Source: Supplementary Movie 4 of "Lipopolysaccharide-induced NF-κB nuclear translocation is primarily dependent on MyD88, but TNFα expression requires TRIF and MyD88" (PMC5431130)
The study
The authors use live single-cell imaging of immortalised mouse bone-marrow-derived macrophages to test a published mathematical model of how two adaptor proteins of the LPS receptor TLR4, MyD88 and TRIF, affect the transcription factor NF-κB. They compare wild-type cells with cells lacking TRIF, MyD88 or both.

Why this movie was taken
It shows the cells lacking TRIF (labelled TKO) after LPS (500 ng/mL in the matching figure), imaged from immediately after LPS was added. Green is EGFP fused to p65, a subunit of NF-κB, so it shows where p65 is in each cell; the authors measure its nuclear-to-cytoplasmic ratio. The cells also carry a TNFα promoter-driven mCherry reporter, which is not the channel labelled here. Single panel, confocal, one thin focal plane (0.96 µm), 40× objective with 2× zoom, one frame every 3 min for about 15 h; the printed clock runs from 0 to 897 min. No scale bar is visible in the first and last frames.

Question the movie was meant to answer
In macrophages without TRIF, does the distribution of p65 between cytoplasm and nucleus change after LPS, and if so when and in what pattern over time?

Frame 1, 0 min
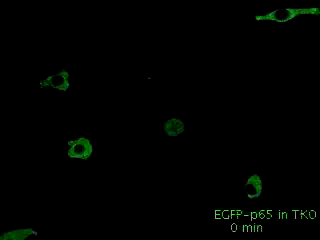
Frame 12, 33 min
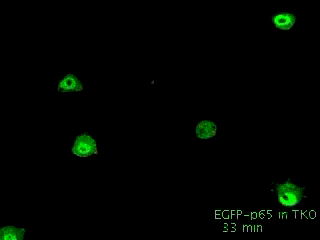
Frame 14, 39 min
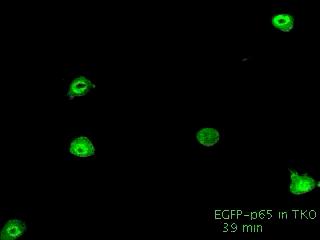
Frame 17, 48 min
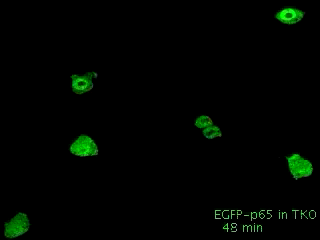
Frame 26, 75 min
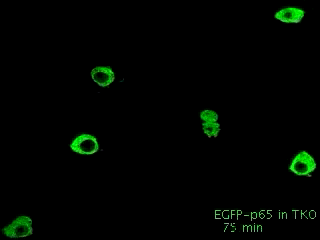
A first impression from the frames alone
A cell caught in mitosis when LPS arrives gives no readable p65 pulse, and its daughters' new nuclei exclude p65 at once. Frames: the round cell has even p65 while five neighbours fill their nuclei (12-48 min). It cleaves at 45-48 min, and its daughters show dark nuclei from about 81-90 min with no filled phase seen first. Knowledge: ending a pulse normally needs p65 to transcribe new IκBα, and transcription is largely silenced in mitosis. Inference: if IKK had destroyed IκBα in this cell as in its neighbours, it would have had little time to remake it, so p65 should have flooded the reforming nuclei. Immediate exclusion hints that TLR4-MyD88-IKK signalling or IκBα breakdown is blocked in mitosis, or that IκBα is remade very quickly after mitotic exit. This is one division, and 48-81 min is unreadable, so a brief nuclear phase could be hidden.

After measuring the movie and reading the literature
No evidence that mitosis blocks the p65 pulse
In the one macrophage that was dividing when LPS arrived, the daughter cells showed dark, p65-free nuclei only 33-36 minutes after splitting, not at once, so the movie gives no evidence that LPS signalling is blocked in mitosis, and one thin focal plane cannot show whether a pulse occurred.

The claim was that a macrophage in mitosis when LPS arrived gave no readable p65 pulse and that its daughters' new nuclei excluded p65 at once, hinting that TLR4-MyD88-IKK signalling is blocked in mitosis. What would decide this is missing: there is no z-stack, chromatin marker, IκBα signal or second such cell. Everything rests on one division and two daughters.

The first half stands. The round cell shows patchy, near-even p65 until it cleaves at 45 min, and the paired brightfield movie confirms the division, while four measured neighbours fill their nuclei. A cell without a nuclear envelope should look even, so this says nothing about signalling.

The second half does not stand. A chromatin-shaped dark bar at 45-48 min disappears, and from 51 to 78 min no dark nucleus appears in 0 of 14 separated daughter-frames. From 81 to 93 min it appears in 10 of 10. Dark nuclei therefore start 33-36 min after the furrow. The four neighbours empty between 63 and 90 min, so the daughters match the slowest.

Did p65 enter the newborn nuclei in between? Some evidence points that way. In a later division in the same movie, 13 of 20 daughter-frames at the matching stage have a dark nucleus. A nucleolus-like spot appears in one daughter, and both darken together.

Evidence against is as strong. Across four late control divisions, 5 of 8 daughters took 24 min or longer to show a dark nucleus. In cells lacking both adaptors, which the paper reports make no p65 response, one pair looked even for over an hour, often in small sections, and one daughter showed no dark nucleus through the end. A 0.96 µm plane can miss nuclei. The area test that might separate a nucleus emptying from one entering the plane was ambiguous, and no daughter nucleus was seen brighter than its cytoplasm.

The paper cannot settle it: the authors excluded dividing and touching cells, and the figures opened and the supplement do not treat mitosis. The nearest paper opened maps RelA responses to TNFα over G1, S and G2, not, in the passages read, over mitosis.

Verdict: the division is real; 'at once' is a misreading of an even phase of about 30 min. The proposed mitotic block loses its only support, though it is not excluded. A delayed pulse remains possible but untested.

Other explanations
1. Delayed p65 entry into the newborn nuclei, then exit with the slowest neighbour (about 33%). FOR: chromatin-dark bars vanish before the even phase; dark in 0 of 14 daughter-frames against 13 of 20 in the later division of the same movie; a nucleolus-like spot in one daughter at 69-78 min; joint, graded darkening. AGAINST: nuclei never seen brighter than cytoplasm; DKO control pair mimics it; half-depth area test ambiguous.
2. Signalling or IκBα breakdown blocked in mitosis (about 9%). FOR: no bright nucleus seen. AGAINST: rested on immediate exclusion, which is not what the pixels show. Not excluded.
3. Very fast IκBα remaking at exit (about 3%): not needed, as dark nuclei come 33-36 min after the furrow. Untested.

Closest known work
Nearest opened: PMC4869934 (eLife 2016; passages). Live RelA imaging sorted by mitosis-to-treatment time: TNFα response reduced or delayed in S phase, strong at late G1, restored in G2. Same: cell-cycle position alters single-cell RelA dynamics. Different: TNFα, HeLa and SK-N-AS cells, and no class for cells in mitosis at stimulation in the passages read.
PMC11541648 (2024; passages): depleting mitotic kinases or kinetochore parts lowers TNFα-induced RELA translocation; a knockdown in carcinoma cells, not the response of a mitotic cell.
PMC7186227 (abstract only): CDK1 holds off cGAS in mitosis; a different sensor.
Left as new: only the unanswered question of LPS given to a mitotic macrophage; this movie does not answer it.

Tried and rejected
Core-to-rim ratio: unstable because nuclei are off-centre and the watershed sometimes merges the pair. Half-depth area, to tell a full nucleus emptying from one entering the plane: ambiguous, growing from about 26-42 to 56-74 px. Clean exclusion time from DKO: not obtained, thin sections often miss the nucleus. Two small WT cells at lower right as a possible early division: too dim. MKO: no usable division. My first draft rated a delayed pulse at about 60%; counting all 8 control daughters lowered it.

